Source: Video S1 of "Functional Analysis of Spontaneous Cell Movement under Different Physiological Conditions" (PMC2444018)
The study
The authors film single Dictyostelium discoideum amoebae moving with no external guiding cue, at the vegetative state and after several periods of starvation. They track each cell automatically and analyse the statistics of its movement.

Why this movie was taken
It shows the typical experimental conditions for vegetative (0 h, not starved) wild-type AX2 cells; a companion movie shows cells starved for 5.5 h. Cells lie on a glass coverslip in a chamber at 21°C, at low density to limit cell-cell interaction. Imaging is phase contrast on an inverted microscope, with no fluorescent marker. Single panel. Cyan lines are overlaid on some cells; they appear to be the tracks of cell centre positions, already drawn in the first frame, though the caption does not explain them. The paper states images every 1 s for 40 min; the file seems to hold one distinct image about every 5 s. A clock in the first frame reads 00:00. Scale bar 100 µm.

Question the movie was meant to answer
How do individual vegetative cells move, in path, speed and direction, when nothing guides them?

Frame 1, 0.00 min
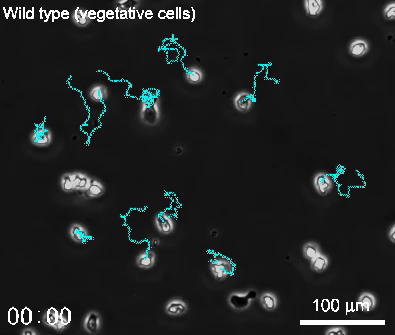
These Dictyostelium amoebae are growth-phase cells, each driving its own crawling with no chemical gradient supplied. From other work, Ras and PI3K signalling patches arise spontaneously at the cortex and promote Arp2/3-driven actin assembly, which pushes out pseudopods. Myosin II contracts the rear and sides, while adhesion to the glass converts these shape changes into travel. Vegetative cells are not yet set up for strong cAMP relay and usually polarise weakly, so new pseudopods can readily redirect them. The experiment asks what path, speed and persistence this internal machinery produces on its own.

At time zero most cells are compact, rounded or slightly oval, with bright phase halos suggesting thick bodies loosely spread on the glass. A few are darker, and probably flatter, including an elongated one among the tracked cells. Most are well separated, but a trio and a pair touch, perhaps after recent division or chance contact.

A single frame shows no movement, but the overlaid tracks, if they are the full coming paths, forecast it: some cells travel several body lengths and turn back, others loop or stay in tight tangles. That would fit locally persistent wandering without a shared direction, with large differences between cells.

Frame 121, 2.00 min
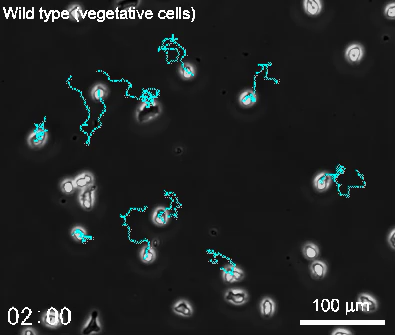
The amoebae are now crawling independently, with no sign of a shared cue. Several tracked cells shift about 7-10 µm, less than a body length, giving net speeds near 4-5 µm/min. One covers roughly 15 µm while others barely leave their place. Their headings differ, and the moving cells advance along their drawn tracks, supporting the reading that these show paths to come.

Shape changes outpace travel. The dark cell beside the tangled track goes from elongated to broad and irregular with little net displacement, probably because competing pseudopods cancel out. Elsewhere, a dark cell with a knob-like protrusion becomes compact and bright late in the interval, while another darkens and grows three corners. Since phase brightness partly follows thickness, these cells are probably switching between spread and contracted states as actin-driven extension and myosin II contraction trade dominance.

The touching pair separates as one partner moves off, and one member of the trio swings outward and elongates. These contacts are therefore loose, whether left by division or chance.

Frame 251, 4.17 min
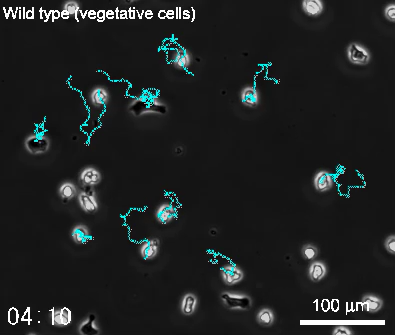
The amoebae still wander without a shared heading, and this interval shows how loosely shape change is tied to progress. The dark cell beside the tangled track stretches from about 30 to 44 µm, with a lobe at each end and an inward-curved edge between them, while its centre barely moves. This is probably a tug-of-war: two actin-driven fronts pull apart while adhesion holds the ends and tension draws in the margin. Stretching before cytokinesis is less likely, since I see no rounding beforehand and no furrow.

The cell bound for the looped track fares better, hardly moving at first and then covering roughly 15 µm along its path, as if one front had won. Most other tracked cells move only a few micrometres.

Three cells, including the leftmost tracked one, darken as they widen, elongate or become angular, supporting the link between darkness and flattening. The trio's cells also draw apart, confirming their loose contact.

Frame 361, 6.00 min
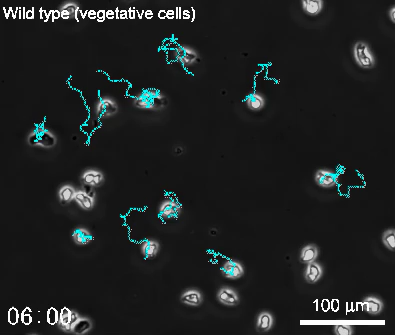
The amoebae keep cycling between spreading and contraction, and only some cycles yield travel. The two-lobed cell by the tangled track loses its far lobe within about 20 s, shortening from roughly 44 to 33 µm, then spreads again toward that side. Its tug-of-war therefore ends in retraction and renewed extension, with only a small net shift and no division. Probably one end lost adhesion or actin support while myosin II tension pulled it in, and a new front then formed there.

The cell on the long V-shaped track first darkens and elongates with little displacement, then advances about 14 µm, near 8 µm/min over the interval. Spreading here precedes travel, as expected if a front must grip before the body follows. The leftmost tracked cell briefly compacts, then widens into two lobes and moves only a little, while an untracked dark dumbbell contracts late into a bright oval.

Two trio members touch again, as do two neighbouring pairs, so contacts form and break as the cells wander.

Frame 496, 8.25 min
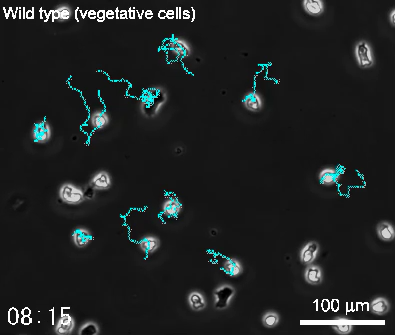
The amoebae keep exchanging spread and contracted states, and the order of the two differs between cells. The cell on the long V-shaped track converts its spreading into travel: it gathers from a darker, ragged shape into a compact bright body while moving about 16 µm along its path. That fits myosin II pulling the rear up behind a gripping front. The leftmost cell stays two-lobed until about 7.5 min, then rounds up within roughly half a minute and barely travels, so its contraction probably just cancels the spreading. An untracked cell does the reverse, flattening from bright to dark in under a minute, then growing concave edges as its corners extend. The cell by the tangled track swings its long axis from sideways to oblique, as a new front probably replaces the old one.

Two trio members press together until they share one outline. Adhesion with overlap is likelier than fusion, but phase contrast cannot settle this; this contact looks tighter than the loose ones noted earlier.

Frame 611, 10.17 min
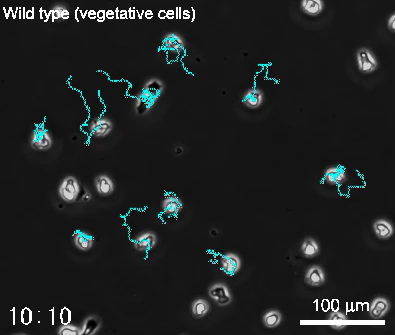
The amoebae still advance in short, unrelated steps, and several convert a spreading cycle into a small net move. The leftmost cell, which had just cancelled its spreading, now broadens on one side mostly after 9.5 min and shifts about 9 µm that way. The V-track cell flattens into a wider oval while moving about as far, its slowest stretch since its run began. The looped-track cell covers roughly 10 µm along its path. An untracked elongated cell widens one end and draws in the other, probably a front winning while myosin II pulls the rear.

The tangled-track cell stretches again to about 45 µm along its oblique axis with little progress, so its tug-of-war recurs. The concave untracked cell, in the lower part of the field, stays dark until about 9.9 min, then gathers its corners and partly brightens within about 20 s, consistent with contraction.

The pressed trio members turn and settle into one smooth oval whose inner boundary fades. Stacking still seems likeliest, but fusion or engulfment is less easily dismissed than before.

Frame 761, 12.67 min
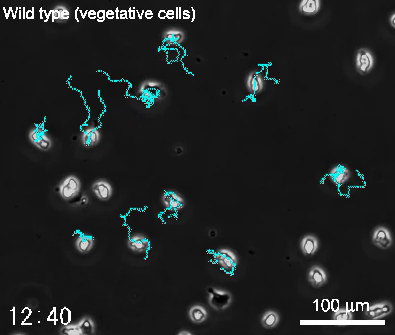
The amoebae keep crawling without a shared heading, and the cells that travel farthest now are those whose shape change favours one direction. The cell on the forked track, away from the tangle, pulls out along its path and advances about 18 µm, near 7 µm/min, mostly after 11 min. The V-track cell rounds up from its wide oval by about 11.4 min yet keeps going, covering about 16 µm toward the bend, so its slow stretch was a pause.

The tangled-track cell withdraws one dark end between about 11 and 11.8 min and ends broader, brighter and almost in place. Contraction, probably myosin II-driven, has again resolved its tug-of-war without producing escape. The leftmost cell extends a narrow, knobbed lobe from about 11.8 min, but its body barely follows. An untracked cell darkens and stays spread, with concave edges, so spreading alone does not propel it.

The merged trio members still share one outline and do not separate, leaving stacking, fusion and engulfment unresolved.

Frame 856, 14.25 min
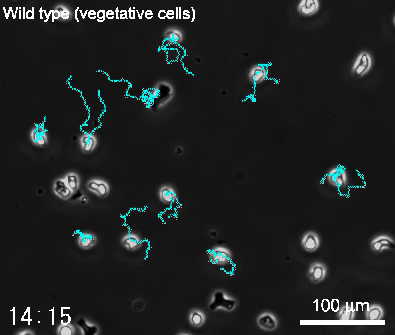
The two pressed trio members separate into distinct cells, so their shared outline was most likely adhesion with overlap; fusion or engulfment now looks unlikely. A cleft appears from about 12.9 min and deepens while one partner turns dark and patchy, probably flattening, and the other stays compact and bright. They still touch, so separate cortical activity is probably peeling them apart.

The tangled-track cell darkens, spreads and shifts about 14 µm, leaving its small territory for now. Its centre now lies beside the drawn track, so the overlay is not a complete record of this cell's position, perhaps because tracking favours its bright parts.

The forked-track cell advances another 11 µm or so while rounding up, near 7 µm/min, whereas the V-track cell slows as it nears the bend. The leftmost cell withdraws its lobe late without having followed it. The untracked concave cell briefly becomes a dark oval, then grows three arms with little travel, as expected if competing fronts cancel out.

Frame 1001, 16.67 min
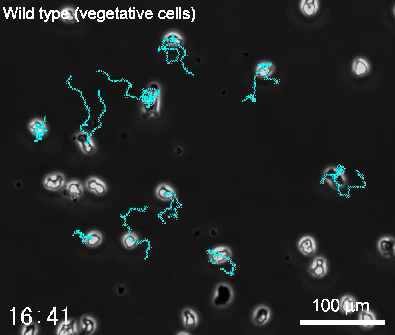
The amoebae still steer by replacing one front with another, and the V-track cell now shows how such a turn begins. Its body stays near the bend until about 15.9 min, then a dark, probably thin front spreads obliquely from the compact body toward the arms of the V. Extension has so far outrun translocation.

The two pressed trio members keep peeling apart, further weakening fusion or engulfment. One moves about 13 µm outward, changing from dark and patchy to a bright oval, while the other drifts about 10 µm toward the third cell; their borders still nearly meet.

The tangled-track cell re-aligns, stretches to nearly 50 µm by 16.3 min, then shortens and settles back over its tangle, so its excursion was not an escape. The untracked three-armed cell withdraws its arms by about 15.5 min, then stays broad and dark with a small shift, so flattening does not require long arms. The forked-track cell slows to roughly 4 µm/min.

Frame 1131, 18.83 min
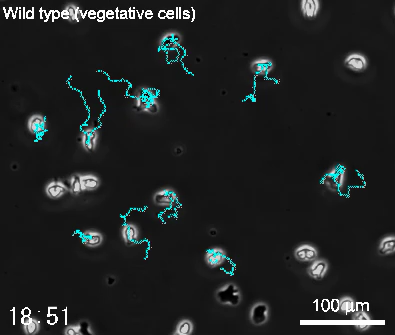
The amoebae spend this interval mostly reshaping, and the V-track cell shows that an axis can swing without the cell giving up its polarity. Its oblique front narrows by about 17.4 min and the body realigns along the stem of the V, shifting less than 10 µm, while the compact bright rear stays at the far end. Actin assembly at the front was probably displaced sideways along the cortex; a new pseudopod beside a withdrawn one would look much the same.

The tangled-track cell shortens again, then pushes out two corners on its far side from about 18.1 min while staying over its tangle. An untracked cell at the edge of the field darkens by about 17.4 min, grows arms and turns compact and bright in the last 20 s or so, completing a spreading-contraction cycle within about two minutes. In this cycle contraction is the quicker phase. The dark untracked cell gathers, then sprouts several short arms, again with little travel.

The middle trio cell narrows as one neighbour moves about 8 µm to press against it, so contacts re-form readily.

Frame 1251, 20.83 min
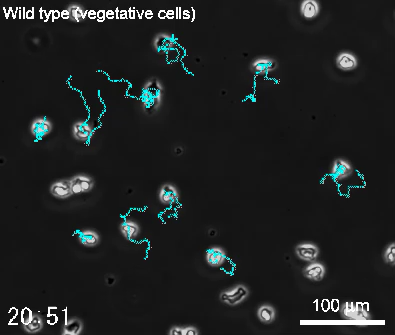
The amoebae are mostly contracting, each on its own schedule, as expected if each cell's cortex sets its own timing. An untracked dark cell near the field's lower edge rounds up by about 19.8 min, the tracked cell near the field's centre shortens at about 20.2-20.5 min, and an angular tracked cell compacts only in the last 20 s or so. The V-track cell links contraction to steering: it rounds up from its elongated shape by about 19.8 min, then ends about 14 µm away, out of the stem and at the base of one arm.

The tangled-track cell withdraws its far corners, spreads on the opposite side by 19.5 min, then realigns to about 40 µm long, so its front again shifts without escape. The many-armed untracked cell keeps only two opposed lobes and becomes a dumbbell. Competing fronts are likelier than cytokinesis, since no rounding came first, but the waist needs watching.

Two trio members again share one outline and the third closes in, supporting reversible adhesion.

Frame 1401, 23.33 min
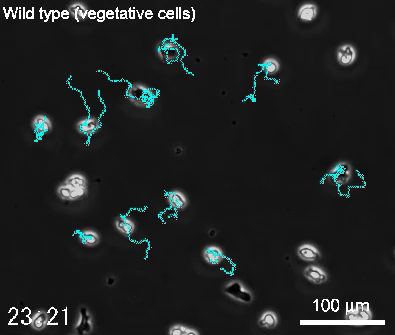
The dumbbell cell gathers its two lobes into one oval by about 21.7 min, so its waist was not a cleavage furrow; one front probably lost and myosin II tension closed the shape. By about 22.1 min it darkens while still round, probably flattening evenly, then stretches into a dark wedge as new fronts choose an axis. Its bright neighbour does not follow, while another dark cell far along the lower edge elongates too, so each cell keeps its own schedule.

The tangled-track cell turns from upright to sideways between about 21.3 and 22.1 min by spreading toward the long exit track, and its centre follows about 10 µm. This may start an escape, though earlier ones failed. The tracked cell near the field's centre withdraws a knobbed end by 22.5 min and shifts about 12 µm away from it, as expected when rear contraction serves travel. The V-track cell shifts only about 9 µm, toward the other arm.

The trio folds from a row into a compact cluster, which fits mutual adhesion without requiring attraction.

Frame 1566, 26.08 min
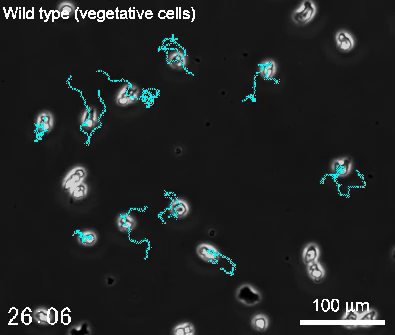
The tangled-track cell has now left its tangle, because this time the contracting end follows the advancing front. Its dark leading part spreads toward the exit track while a tail stays stretched over the tangle until about 25.2 min. The tail is withdrawn by about 25.6 min and the body gathers into a compact, brighter cell about 16 µm away. A stable front with myosin II-driven rear release is the likely cause; earlier tugs-of-war ended with the front lost instead.

The former dumbbell cell shows how quickly the cycle can repeat: it gathers from a dark wedge into a bright body by 24.7 min, then is dark and flat again by 25.6 min, shifting about 13 µm. The V-track cell swings from oblique to upright after 25.2 min and starts into an arm, turning in place before travelling.

The trio unfolds into a pair with one cell attached beside it, while two cells elsewhere come into end-to-end contact, so adhesion continues to rearrange.

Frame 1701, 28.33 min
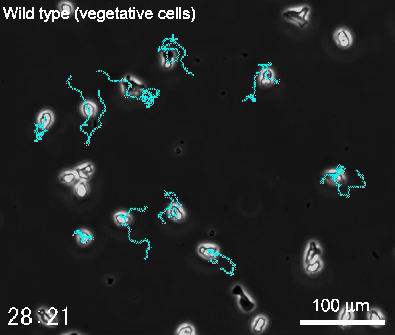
The amoebae keep shifting between contraction and spreading, and the V-track cell now carries out the turn it began earlier. Its trailing end is drawn in between about 26.5 and 27.2 min, and the body rounds up about 10 µm farther along an arm, probably by myosin II contraction behind a front that held.

The escaped tangled-track cell shows how weakly such a success is kept. From about 26.8 min it darkens from one side, then by 28.0 min flattens into a broad, oblique shape reaching back to the tangle's edge. Its centre still moves about 11 µm, so its front is redirected, but its escape is not yet reversed.

The former dumbbell cell, which has stayed in view throughout, stretches again from a broad dark shape into two lobes with a narrow waist after 27.2 min. Competing fronts remain likelier than cytokinesis, given the earlier waist that closed.

The trio's overlapped pair resolves into separate cells still joined centrally, while the end-to-end pair presses into one outline, again supporting reversible adhesion.

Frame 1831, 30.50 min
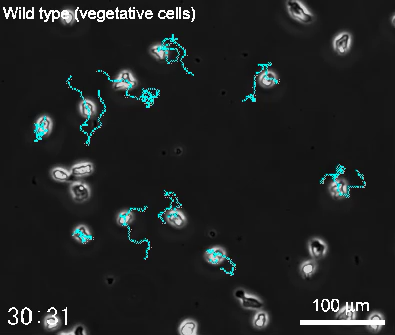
The escaped tangled-track cell resumes its escape, and the order of its contraction shows how. The side facing the tangle brightens and gathers first, by about 29.4 min, while the far side is still dark and probably flat. The whole cell then compacts into a bright, cornered body about 12 µm farther along its exit track. Myosin II probably drew in the rear while the front held, so the earlier reach back toward the tangle failed.

The looped-track cell also brightens and compacts while moving roughly 12 µm. The right-hand tracked cell darkens as it shifts about 14 µm, then brightens within the last 20 s or so. The V-track cell rests, rounded, after its turn.

The dumbbell stretches to about 38 µm by 29.1 min, then one lobe shrinks to a knob as the other widens and swings sideways. These unequal lobes favour a losing front over cytokinesis, though the waist persists.

The pressed end-to-end pair regains two clear outlines by about 29.0-29.4 min, confirming overlap, but the cells still touch at the end as one darkens. The trio's cells extend apart, and one darkens.

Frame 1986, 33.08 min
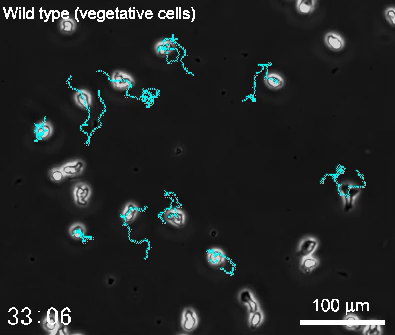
The amoebae keep using the same cycle, and the right-hand tracked cell now runs it in reverse order to its last contraction. It extends away from its drawn track from about 31.4 min and darkens by 32.2 min. It ends as a flat, Y-shaped body with two corners and a narrow tail, its centre about 15 µm away. The tail may be a retracting rear under myosin II tension, but a competing front is possible.

The V-track cell ends its rest by stretching along the arm until about 32.2 min, then shortens about 12 µm farther on, as expected when a front holds and the rear follows. The escaped tangled-track cell only elongates and slows.

The dumbbell's smaller lobe regrows by about 31.8 min, which weakens my reading of a losing front. It then swings upright and touches a neighbour. The persistent waist leaves cytokinesis possible, but the lobes stay joined.

The trio's lower cell, already dark, pushes out three arms by about 31.5 min, then draws them in and brightens, standing clear of the others. One partner of the remaining pair becomes round.

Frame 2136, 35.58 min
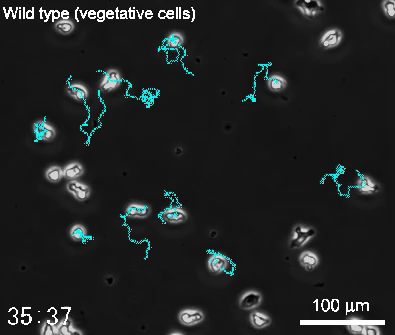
The amoebae still turn a stretched shape into travel only when one end lets go. The right-hand tracked cell shows this: its narrow tail is withdrawn within about 25 s, then it gathers and brightens while its centre moves about 20 µm, ending on its drawn track. The tail was therefore probably a rear drawn in by myosin II, not a competing front.

The dumbbell ends its long stretch the same way, and it does not divide. Its lower lobe shrinks to a dark knob on a thin stalk by about 34.4 min, pulls away from the neighbour and is drawn into the upper body by about 35.3 min, which then flattens into a dark oval. The bright neighbour was already a separate cell before they touched, so two cells met and two remain.

The V-track and escaped tangled-track cells advance only about 10-13 µm. The tracked cell beside the one near the field's centre swings from upright to sideways mostly after 34.8 min, probably as a new front replaces the old.

One trio partner shortens while the detached cell rotates back almost against the pair, so regrouping remains reversible.

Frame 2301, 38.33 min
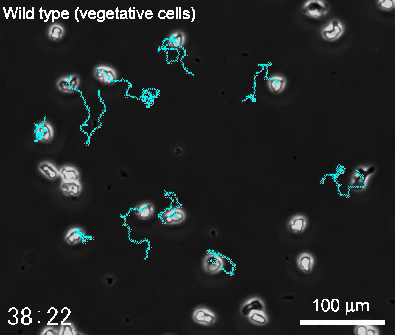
The amoebae keep turning contraction into travel when one end holds. The tracked cell that had swung sideways beside the one near the field's centre draws its trailing end in between about 36.0 and 36.5 min, rounding up about 10 µm farther along its new axis, so that front evidently held. The angular, untracked dark cell gathers and brightens between about 36.5 and 37.4 min, ending compact about 16 µm away, probably through myosin II contraction. The V-track cell advances about 13 µm, nearing the end of its drawn path, and the escaped tangled-track cell about 10 µm.

The right-hand tracked cell instead flattens again from about 36.5 min and extends a narrow arm, with only a modest shift, so gathering did not lock in its polarity.

The former dumbbell cell spreads into three corners, then brightens and curves against its neighbour, returning to a cell it had just let go. Two trio cells press together as the third elongates and swings.

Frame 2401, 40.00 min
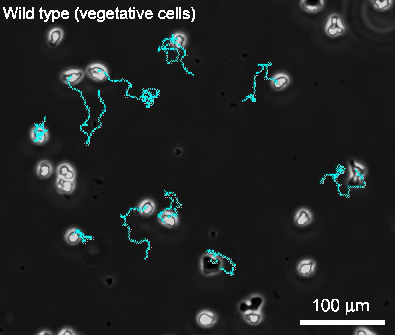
The amoebae end the film as they began, each spreading and contracting on its own schedule. The V-track cell broadens sideways and moves about 9 µm to the end of its path. It finishes only about 35 µm from the track's other end after roughly 150 µm of travel, so locally persistent steps need not carry a cell far when fronts are redirected. The escaped tangled-track cell moves about 10 µm farther out, so that escape held, and it meets the V-track cell edge to edge in the last seconds. Chance convergence is enough to explain this meeting.

The right-hand tracked cell withdraws its arm by about 38.9 min, then restretches upright into a dark, cornered shape, with a small net shift; its fronts probably still compete. The tracked cell on the hairpin-shaped path, lower in the field, flattens into a dark, angular body almost in place, again showing that spreading alone does not propel.

The trio's elongated member rounds up and leaves its pair, as expected if contraction overcame weak adhesion. The former dumbbell cell grows lobes again but stays against its neighbour.

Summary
Each amoeba moves by its own cycle of spreading and contraction. From other work, spontaneous Ras/PI3K activity promotes actin-driven pseudopods, myosin II contracts the rear, and adhesion turns shape change into travel. None of these was labelled here.

Cells moved along unrelated headings: in 2-min steps the tracked cells were no better aligned than chance. Spreading produced travel mainly when one end held and the other released. The tangled-track cell stretched to 44 µm at 4.17 min, about 45 µm at 10.17 min and nearly 50 µm at 16.3 min without leaving. It escaped by 26.08 min, once its tail was withdrawn behind a persistent front, and was still moving outward at 40 min, when it met the V-track cell. The V-track cell put out a front back toward the arms from about 16 min, swung it into line with the stem, left the bend near 20 min and climbed the second arm after 25 min. The leftmost cell reshaped repeatedly but finished almost where it began. Neighbours touched, overlapped and separated, notably the trio (cleft from 12.9 min).

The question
The movie answers it partly. Unguided vegetative cells wander: they make short, locally persistent steps broken by pauses and turns. Minute-to-minute speeds averaged about 2-5.5 µm/min per tracked cell, near the 4.0 ± 2.0 µm/min reported for vegetative cells elsewhere (PMC2581918); active steps ran at about 4-8 µm/min. Between 0.00 and 40.00 min, net displacements range from roughly 3 to 70 µm, and the V-track cell ended only about 35 µm from its start after about 150 µm. Nine of the ten tracked cells ended somewhat toward the same side of the field, too few and too weak a trend to show a cue. In the companion movie, three clearly followed 5.5 h starved cells averaged about 7-11 µm/min and ended about 115-240 µm away. Ten cells in one field cannot define speed distributions, persistence time or the kind of random walk.

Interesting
First, cells switch between dark, spread and bright, compact states: brightness fell as area rose in nine of ten tracked cells. Either change can take well under a minute. The dark untracked cell brightened roughly every 3-6 min until about 25 min, somewhat slower than the 2.5-3.5 min shape oscillations reported in vegetative cells (PMC2581918). This could be an excitable cortical cycle. I am confident of the switching, less so of its cause. Interference reflection imaging with actin and myosin II reporters, plus myosin II-null cells, would test it.

Second, the tangled-track cell spent over 20 min in place, then made a sustained exit. Its mobility may have two states, set by whether rival fronts coexist. I have moderate confidence, from one cell. Imaging PIP3 and actin fronts in many long tracks would show whether a single front predicts escape.

Third, one dark untracked cell became a two-lobed dumbbell near 20 min and again from about 27 min, yet never divided. Its waist closed by 21.7 min, and the second time its lower lobe was drawn back into the upper body by about 35.3 min, beside a neighbour that had been separate all along. A waist in a crawling amoeba can therefore come from rival fronts alone. I am confident there was no division, less sure why this cell stays so flat; stronger adhesion is one guess, testable by reflection imaging. From other work, adhesion to the substrate drops about tenfold over the first 6 h of development (PMC4172474), so such tugs-of-war should ease in starved cells.

